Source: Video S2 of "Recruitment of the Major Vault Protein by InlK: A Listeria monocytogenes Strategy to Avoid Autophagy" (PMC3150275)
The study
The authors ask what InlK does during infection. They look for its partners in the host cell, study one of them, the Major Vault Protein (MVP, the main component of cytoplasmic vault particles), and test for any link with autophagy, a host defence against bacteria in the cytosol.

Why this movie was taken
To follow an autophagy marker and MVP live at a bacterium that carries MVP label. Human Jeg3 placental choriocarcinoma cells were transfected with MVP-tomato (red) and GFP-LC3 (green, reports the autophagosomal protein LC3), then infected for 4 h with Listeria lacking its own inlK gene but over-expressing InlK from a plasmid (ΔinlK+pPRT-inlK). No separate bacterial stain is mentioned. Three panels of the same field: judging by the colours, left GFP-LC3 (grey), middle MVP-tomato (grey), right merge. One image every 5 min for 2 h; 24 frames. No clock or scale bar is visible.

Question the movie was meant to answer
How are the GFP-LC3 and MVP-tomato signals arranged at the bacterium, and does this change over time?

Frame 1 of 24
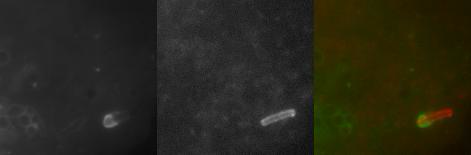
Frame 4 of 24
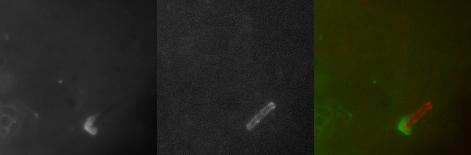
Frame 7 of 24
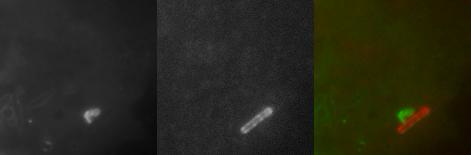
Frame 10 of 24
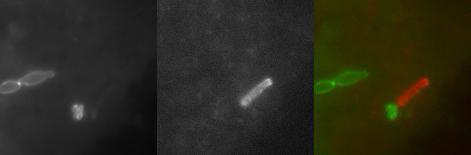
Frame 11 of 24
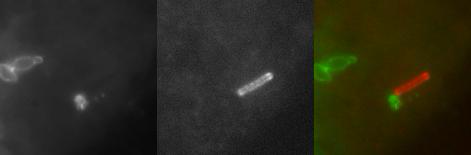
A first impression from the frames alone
An LC3 cup comes off the bacterium whole, keeps its curve off the rod, then becomes a lobed clump within about 10 min. Frames: the LC3 cup with a faint sleeve recedes along the rod (1-5). It lies against the flank as a still-curved crescent (6-7), is clear of the rod by frame 8, and is a cluster of lobes by frame 9. The MVP coat stays continuous throughout. Knowledge: a phagophore normally extends to closure, so withdrawal of a visible cup is not the expected sequence. Inference: the crescent holds its curve without its cargo as a template, then breaks into vesicles or collapses. This could be an aborted phagophore, or LC3-marked vacuole remnant being shed. If it is aborted autophagy, the MVP coat might cause failure of adhesion after initiation, not failure of initiation. The identity of cup and clump is inferred across the large step between frames 7 and 8.

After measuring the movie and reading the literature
A host LC3 cap detaches and crumples
In one filmed bacterium, a cup of host autophagy-marked membrane around one end of an MVP-coated Listeria comes off in one piece and ends as a lobed clump, while the bacterium stays coated and grows longer; the paper already reports the detachment and I found no mention there of the clump.

What is untested comes first. This is one bacterium; the only other LC3 movie shows no detachment; and nothing here tests whether MVP is the cause or what the membrane is.

Autophagy normally captures a cytosolic bacterium by extending an LC3-bearing membrane until it closes. Here an MVP-coated Listeria begins with such a structure around one end, and coverage shrinks instead. The share of LC3 lying on the rod falls from 52% to 3% between frames 1 and 6, and a gap of 13.5 px opens at frame 8. LC3 on that pole drops to background. The observation is real.

The weak point was identity across frames 7 to 9, because the movie crops the object at frame 8. Figure 5C shows the same time point with a lower crop: one bent, lobed body clear of the bacterium. Size is similar before and after, and LC3 label is not lost. It is not constant either: it averages 19% more after separation and is 13% higher at frame 9 than at frame 7. One object is by far the likeliest reading, not a proof.

The first reader's shape story is too sharp. The cup fills in gradually, lobes show by frame 7, and bent outlines return in frames 12, 15 and 22. Part of the change may be rotation. The compact body touches or nearly touches the bacterium's end in frames 10, 11 and 13, with slight overlap but no new cup. The rod lengthens from 41 to 51 px.

MVP is about as strong under the cup as at the bare end, with LC3 outside it. In this bacterium the coat and an LC3 membrane coexisted at one pole, which the paper's model drawing does not show. MVP could have arrived later, so late failure of retention or closure is only compatible. Another Listeria strain needed no InlK to evade autophagy. A vacuole remnant is a live alternative, since remnants are pulled off Shigella.

The authors report detachment and failed elongation, and plot frames 1-8. The later clump, retained label and failed re-wrapping are in their movie but not in the passages I read. Bacteria leaving lasting LC3 bodies are known for M. tuberculosis. What remains is a detail of one published event, scored low.

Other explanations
1. Ruptured-vacuole remnant with LC3, not a new phagophore. FOR: vacuole remnants are pulled off Shigella (PMC10844605) and lie beneath the phagophore on Salmonella (PMC8629118). AGAINST: at least 4 h of infection, and MVP already coats the rod beneath the LC3. Within the detachment reading, roughly 45% remnant to 55% phagophore; this movie cannot separate them.
2. Cup lost from focus and a different clump arrives. FOR: frame 8 is cropped in the movie; label is higher afterwards. AGAINST: Figure 5C shows one intermediate body of similar size. About 7%.
3. Cup and rod merely overlapped at different depths. FOR: single plane, and colour registration untested. AGAINST: shell on both sides of the pole in frames 1-3. About 8% for frame 1; flank contact in frames 6-7 could well be projection.
4. Cup-to-clump change is mainly rotation or focus. FOR: bent outlines recur in frames 12, 15 and 22. AGAINST: small lobes and rings persist in frames 9-15. About 30%, for the shape change only.

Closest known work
Nearest: PMC3150275 (opened, source): the same event; detachment reported and plotted. Left as new: the later lobed clump, its retained label, and contact without re-wrapping, each in 1 bacterium.
PMC7710011 (opened in part): M. tuberculosis escapes LC3-positive tubulovesicular structures that last for hours near but not tightly on bacteria. Same kind: a bacterium leaves a lasting LC3 body. Differs: macrophages, ESX-1, phagosome damage, no MVP, no cup withdrawal in the passages read.
PMC10844605 (opened in part): Shigella vacuole remnants pulled off by dynein or fragmenting in 5-15 min. Differs: galectin-3 marker, soon after entry.
PMC5438358 (opened in part): Plasmodium sheds LC3-bearing vacuole membrane as vesicles; its introduction says bacteria such as Listeria use actin motility to shed autophagy proteins.
PMC4430529 (opened in part): in Listeria 10403S, inlK deletion did not impair evasion and MVP recruitment was not seen; this limits any MVP causal claim.
PMC8629118 (opened in part): vacuole fragments beneath Salmonella phagophores, fixed EM.
PMC8143212 (abstract opening only): repeated ATG13 translocation in mitophagy, a lead only.

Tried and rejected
Local-maximum counts do not separate cup from clump (3-6 peaks in frames 1-7; 3-4 in frames 9-15). Hull deficit is non-monotonic, so no discrete shape transition is claimed. My earlier wording 'label conserved' was rejected: it rises 12-19%. Empty-aperture control: medians 14-532; 95th percentiles 0.8-2.1k in frames 1-7 but up to 5.4k in frames 10-12, where other LC3 rings enter; the real object (11.8-17.1k) is well above all. The rise in frames 16-19 coincides with blur and brighter surroundings and is not read as growth. Registration on neighbouring rings was too weak for drift correction. LC3 and MVP at opposite poles was rejected: MVP is comparable under the cup.

